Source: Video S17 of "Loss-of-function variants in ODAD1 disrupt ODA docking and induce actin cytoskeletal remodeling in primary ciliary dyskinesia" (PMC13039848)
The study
The authors grow nasal epithelial cells from patients with primary ciliary dyskinesia, an inherited disorder of motile cilia, at an air–liquid interface (ALI) to form airway epithelium. The patients carry variants in ODAD1, which encodes a component of the complex that docks outer dynein arms in cilia. The authors examine cilia, multiciliated cells and the actin cytoskeleton.

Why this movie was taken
It is the vehicle control for a test of the actin-depolymerizing drug cytochalasin B. The culture is from a patient homozygous for the splice-site variant c.-41-2A>C (which patient is not stated). DMSO was added to the basolateral medium for 48 h from Day 12 of differentiation; analysis was on Day 24. Label-free, greyscale high-speed video microscopy (methods: DIC, 60× oil objective, 37 °C, 255 frames per second); no fluorescent marker. Single panel; scale bar 20 µm. No clock is printed. The file has 2000 frames but only about 500 distinct ones, so many are repeats and playback timing is uncertain.

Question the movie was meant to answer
What ciliary movement, if any, is there in this vehicle-treated culture, and where in the field?

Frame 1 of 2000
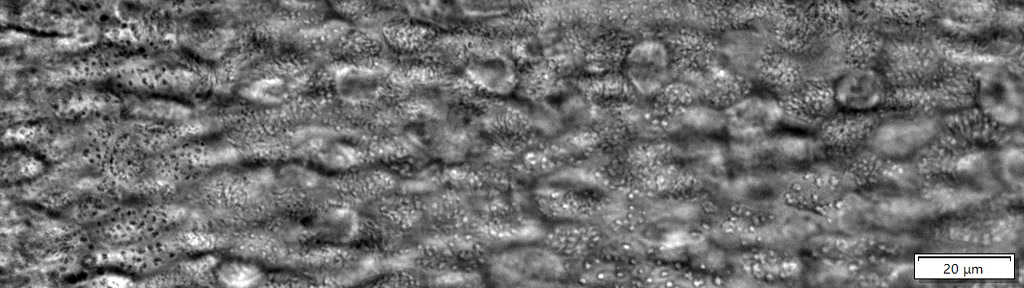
This is a nasal airway epithelium seen from its apical face, where multiciliated cells normally sit among secretory cells. Each multiciliated cell carries up to a few hundred motile cilia, rooted in basal bodies held within an apical actin network. Outer dynein arms, fixed to the axoneme's doublet microtubules by the docking complex that includes ODAD1, supply much of the power and beat frequency that move mucus. In other ODAD1-deficient airways, these arms are missing and most cilia are still or barely flicker. This patient's splice variant probably reduces ODAD1, though some correctly spliced transcript could remain. The DMSO culture sets the baseline for asking whether loosening actin with cytochalasin B alters ciliation or movement.

The epithelium here is a continuous, crowded sheet. Many cells have finely stippled apical surfaces, which could be short microvilli or cilia seen end-on; DIC without a marker cannot separate them. In the close-up, one cell bears fine, fanned strands that look like a ciliary tuft lying over. Smooth, rounded cells bulging between their neighbours are probably secretory or extruding cells, and coarse grains in others may be secretory granules. A single frame cannot show beating, so ciliary motility remains open.

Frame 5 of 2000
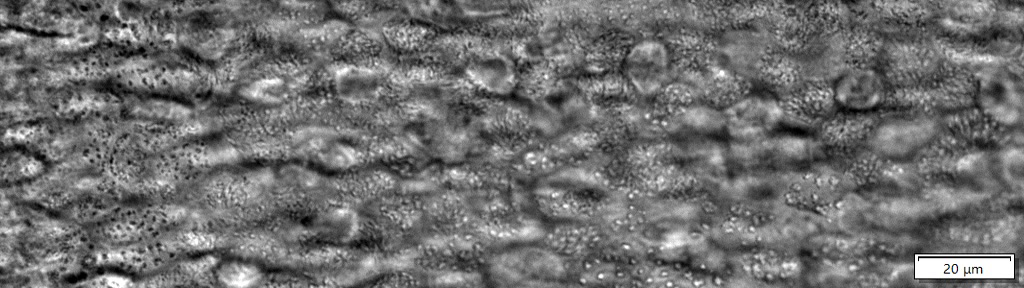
The epithelium shows no ciliary movement over this interval. The fanned strands on the cell that probably carries a ciliary tuft keep their arrangement, and the stippled surfaces and rounded cells around it hold their positions. Slight differences in the strands are no greater than image noise.

This is weak evidence for immotility. The two images are separate exposures, because their grain differs everywhere, but they are only one image interval apart, about 4 ms if the rate is 255 per second. In the healthy ALI culture filmed for the same study, a beat takes about seven or eight images, so this step would cover only about an eighth of a cycle. A cilium in mid-power stroke might shift visibly in that time, but one pausing or recovering slowly might not. The stillness therefore fits the loss of outer-arm force expected from reduced ODAD1, but cannot yet distinguish it from slow or intermittent beating.

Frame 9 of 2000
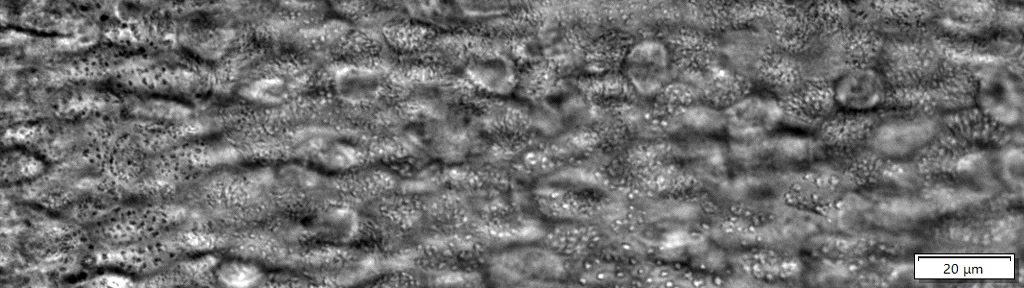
The probable ciliary tuft remains still across this second step. Its fanned strands differ from the previous image only as much as image noise changes any part of the sheet, and the rounded cell, bright granules and stippled surfaces around it also keep their places. No other cell shows ciliary movement here.

Even without outer arms a little movement would be possible. Inner dynein arms, which dock separately from the ODAD1 complex, can bend axonemes weakly, and residual ODAD1 might leave some outer arms in place. In other patients, splice variants that leave a partly working ODAD1 slow the cilia rather than stop them [PMC8835943, PMC10651219]. A weak bend of that kind is not seen, but two image intervals cover only about a quarter of a beat in the study's healthy culture, so this is still too short to call the cilia immotile.

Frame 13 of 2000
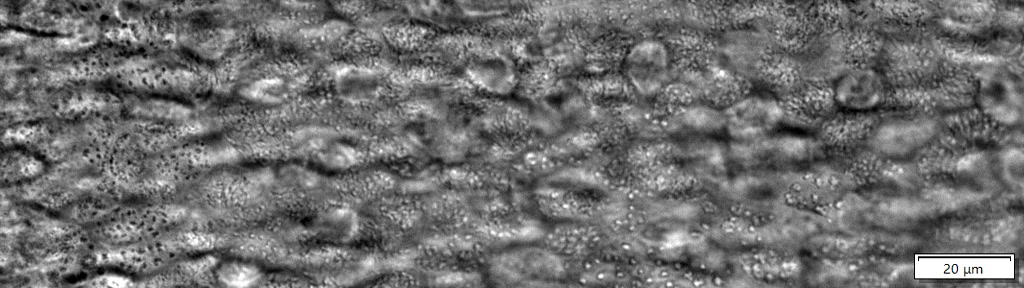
The probable ciliary tuft beside the rounded cell still shows no movement. A fine oblique strand at its outer edge is a little less distinct, but so faint a strand can be hidden by image noise, and the tuft as a whole differs from the earlier images no more than the rest of the sheet does. The adjoining cell's rim, the granules and the stippled surfaces hold their places.

Three steps now span roughly 40% of a beat in the study's healthy culture, long enough for a normal power stroke to have displaced the strands. None did, which begins to favour stiff or resting axonemes, as expected if too few outer arms are docked. A cilium paused between strokes, or beating much more slowly on inner arms alone, would look the same over so short a time. If the strands are microvilli or short, immature cilia, no stroke would be expected at all.

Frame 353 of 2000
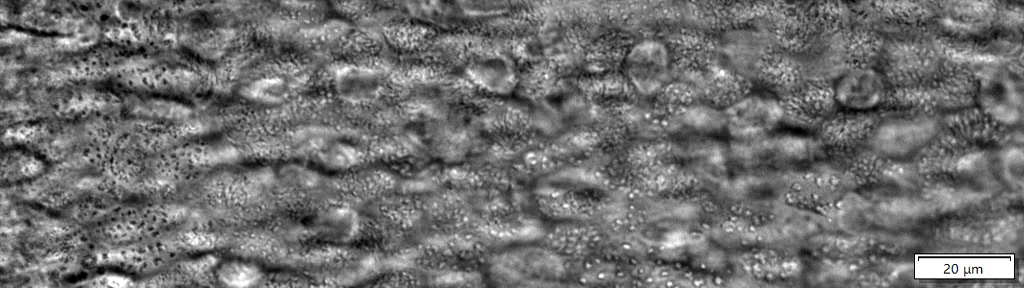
The epithelium shows no beat over this longer interval. On the cell near the middle of the sheet, the fanned strands, which are probably cilia lying over, keep the same roots, spread and direction. The interval holds 85 distinct images, about eleven beats of the study's healthy culture. At 255 images per second those healthy cilia would beat at about 33 Hz, well above the 10–13 Hz reported for healthy children's nasal cilia [PMC7545929], so the images are probably further apart than 4 ms and beats are a safer clock than seconds.

Two things do change. A patch of surface by the bright granules next to the tuft slowly alters its shading, one edge brightening as the adjoining part dims, probably because something out of focus is shifting there. A few specks, mostly about a micrometre or less across, among the dark-dotted cells and beside one stippled cell, switch between two states for several images at a time without rhythm. These could be loosely held granules or rare twitches of single protrusions, and neither carries anything across the surface. Stiff cilia would fit lost outer-arm force, while immature cilia or microvilli would also look still.

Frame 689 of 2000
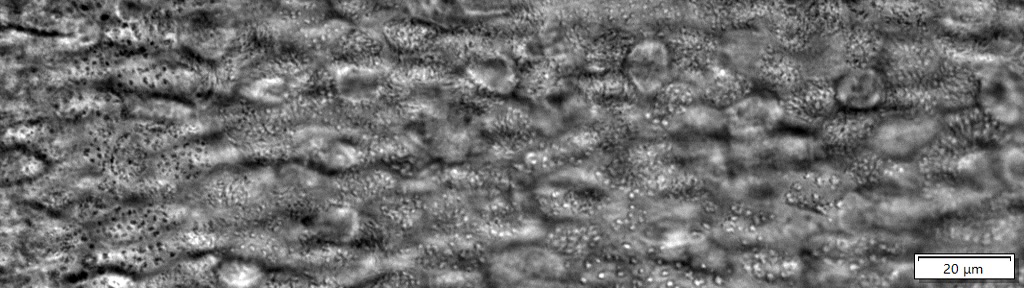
The probable cilia hold their posture without a beat for another eleven or so beats' worth of images, judged by the study's healthy culture. Below the smooth, rounded cell, the short, fanned strands keep their spacing and lean. The whole sheet slides by less than 0.1 µm, equally everywhere, so this is stage drift rather than cell movement, and no surface transport is evident.

The patch by the bright granules next to the tuft goes on changing, its bright edge strengthening and the part beside it dimming. So slow and one-directional a change cannot be ciliary beating. It is probably a cell surface rising or sinking, or an out-of-focus body sliding past. Three of the small specks switch again toward the end of the interval, each for a handful of images and out of step, more like loosely tethered grains than a shared beat.

If the strands are mature cilia, they are probably held near their resting shape because inner arms alone generate too little bending without enough docked outer arms. Without a marker, microvilli or immature cilia remain possible, so stillness alone does not show whether the deficit lies in dynein force or in ciliation.

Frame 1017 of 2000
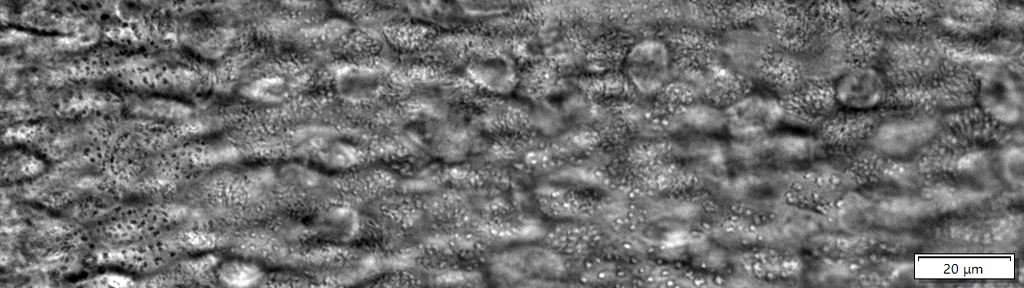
The epithelium has produced no beat by the midpoint of the file. Below the smooth, rounded cell, the probable cilia keep their fan, lean and spacing, and cell borders, stippled surfaces and granules hold their places apart from the slow common drift of the sheet. There is still no sign of surface transport.

The record now holds about 255 distinct images, in which the study's healthy culture would beat some thirty times. The sustained posture therefore favours static or nearly static axonemes, as expected if too few outer arms are docked, although rare twitches or bends below the resolution remain possible. The stillness extends across the sheet, so it is not peculiar to one cell, but how many of these cells carry mature cilia is uncertain without a marker.

The exceptions remain local. The patch beside the bright granules keeps dimming along one side, and a single speck among the dark-dotted cells returns to a state it held before. A speck that revisits the same position is probably tethered, but one so small and irregular moves no fluid that can be seen.

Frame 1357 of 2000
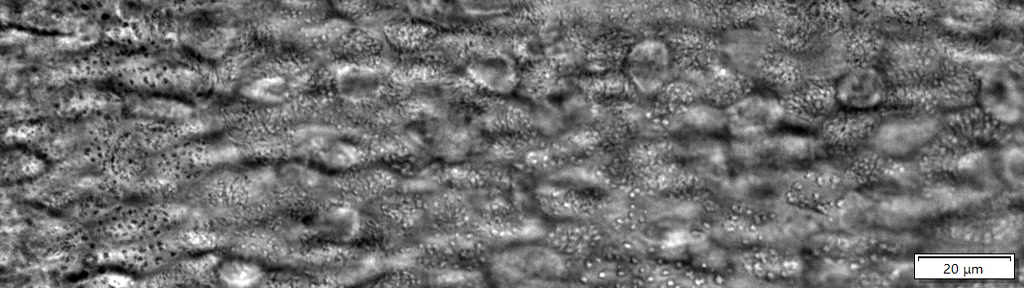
The epithelium still shows no ciliary beating, but the sheet is jolted once. Between about frames 1105 and 1137 every cell moves sideways together by about 0.2 µm and back. Because the whole field moves equally, this is probably a knock to the dish or stage, not a twitch of cilia. The jolt leaves the stippled and bristle-like surfaces in the middle of the sheet with the same pattern as before.

The patch beside the bright granules dims fastest in this interval, and the shaded band there is spreading over cell surface that was pale. It does not follow the sheet's drift, so something local is moving, probably a body or cell edge just out of focus. The bright granules stay put, so they are probably inside cells or stuck to the surface, and their stillness is only weak evidence against fluid flow.

The study's healthy culture would have beaten over forty times by now. A regular beat, even one several times slower than normal such as inner arms might sustain, is therefore unlikely. The stillness fits too little docked outer-arm force, but cells with few or immature cilia would look the same. As a vehicle baseline, it means that clear beating after cytochalasin B would stand out.

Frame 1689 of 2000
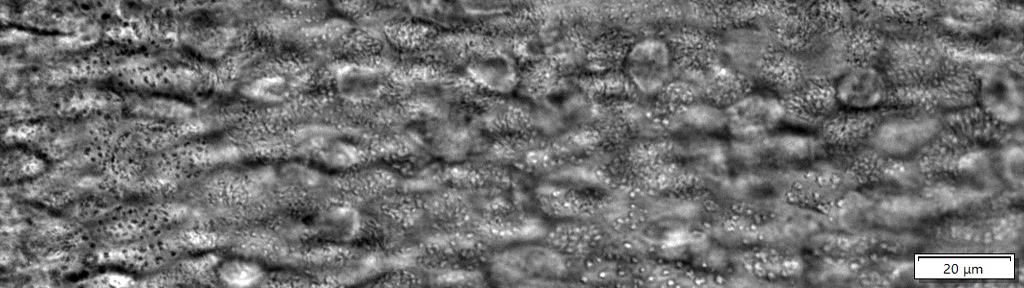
No cell shows a beat. In most of the sheet the stippled cells keep the pattern of individual spots and short bristles on their apical surfaces. The granules beside them have not been carried along, and the only shift they share is the sheet's slow drift.

That spot-by-spot constancy bears on what the stipple is. Long, mature cilia, even paralysed ones, can sway in moving fluid, whereas microvilli, short cilia or the anchored bases of cilia would hold a fixed array. The stippled cells therefore probably show short or basal structures at this focal plane, although still cilia in quiet fluid could look the same. This weakens the stipple as evidence for failed dynein force, because some of these cells may have little ciliary shaft to move.

The patch beside the bright granules continues to dim, now more slowly, so whatever is shifting there is settling. The record now holds more than fifty beats' worth of images, judged by the study's healthy culture, without sustained beating; rare twitches remain possible.

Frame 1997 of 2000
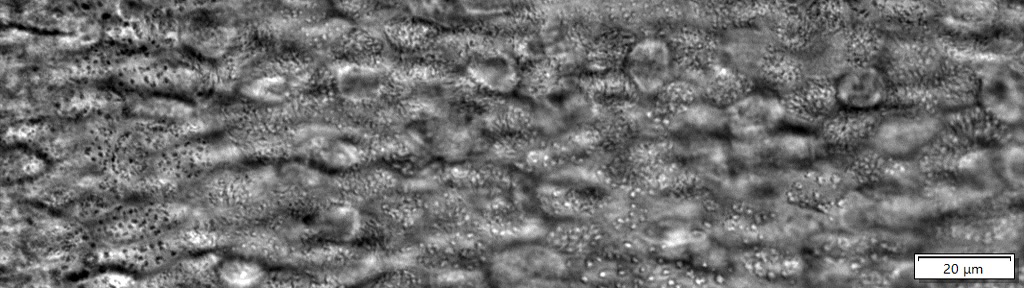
The epithelium ends the recording without a ciliary beat or any visible surface transport. Below and to one side of the smooth, rounded cell, the short, bristle-like strands keep their roots and lean, and the stippled cells and granules hold their places. The patch next to the bristles and bright granules is still dimming slowly, a steady local change rather than an oscillation, so it is probably a surface or body moving out of focus. Two or three specks among the dark-dotted cells switch state again, briefly and out of step. These are the only candidates for active movement, and each is mostly about a micrometre or less across.

The film holds 500 distinct images, in which the study's healthy culture would beat about sixty-five times. Sustained, effective beating is therefore very unlikely anywhere in this focal plane. That fits too little outer-arm force from reduced ODAD1, but sparse or short cilia would also look still. Separating the two would need ciliary and outer-arm staining, and judging any cytochalasin B effect needs the treated culture.

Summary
In airway epithelium, multiciliated cells move mucus by beating hundreds of cilia rooted in an apical actin network. Outer dynein arms, docked by a complex containing ODAD1, supply much of the force. This vehicle-treated patient sheet showed no beating in 500 distinct images. The study's healthy ALI culture, filmed in the same format, completes a beat about every seven or eight images, so this film covers about sixty-five of its beats. At 255 images per second the film would last two seconds, but the healthy cilia would then beat at about 33 Hz, well above the 10–13 Hz reported for healthy children's nasal cilia [PMC7545929]. The images are probably further apart, and the film may last about five seconds.

The probable ciliary tuft did not change beyond image noise in frames 1–13, and bristles, stipple and granules kept their places to the end. The whole sheet slid steadily by about 0.5 µm, and was jolted sideways by about 0.2 µm near frames 1105–1137. Every part of the sheet moved equally both times, so neither was ciliary.

The kymograph's brief flicker near frame 1100 is that jolt. Its slow darkening is a real local change, in a patch some 10–15 µm across by the bright granules mid-sheet, and remains after the sheet's drift is removed. Too little outer-arm force is a probable explanation for the stillness; short or sparse cilia are another.

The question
Largely answered for this focal plane. No cell in the field beats. A search of the whole field for rhythmic change found none in the epithelium, whereas the same search found it across nearly all of the healthy culture. What moves is small and irregular: about a dozen specks, mostly about a micrometre or less across and together under 0.1% of the field, lie mainly among the dark-dotted cells at one end and beside one stippled cell further along. They switch between states, often for about five to twenty-five images. They could be tethered granules or isolated twitches. Bends too small to resolve and movement above the focal plane remain possible. The movie cannot say how many cells carry mature cilia or whether DMSO contributed. The companion culture given cytochalasin B also shows no sustained beat in its one film, which does not tell whether the drug changed ciliation.

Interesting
First, the mid-sheet patch changes shade in one direction throughout the film, fastest around frames 1017–1357, and a shaded band there shifts by roughly a micrometre relative to the cells around it. The change is clear; its cause is a guess. A cell surface could be rising or sinking, or mucus or an out-of-focus body sliding past. Focus drift of the whole sheet is unlikely, because the rest of the sheet does not change in the same way. Recordings at several focal depths, with beads in the fluid, would test this.

Second, neighbouring cells at one end of the sheet contain dark, round spots, typically about 0.8 µm across, while cells elsewhere hold bright granules. The spots may be secretory granules, vacuoles or surface pits, and focus can reverse their contrast. Most of the switching specks lie among them, which would suit small bodies jostling in place. The clustering is clear; its meaning is a guess. Mucin staining and electron microscopy could identify them.

Third, some cells bear splayed bristles while many show only fixed stipple. This might reflect differences in ciliary length or basal-body docking, or simply focus. My confidence is low. Staining acetylated tubulin, a basal-body marker and actin in the same imaged cells would distinguish these.

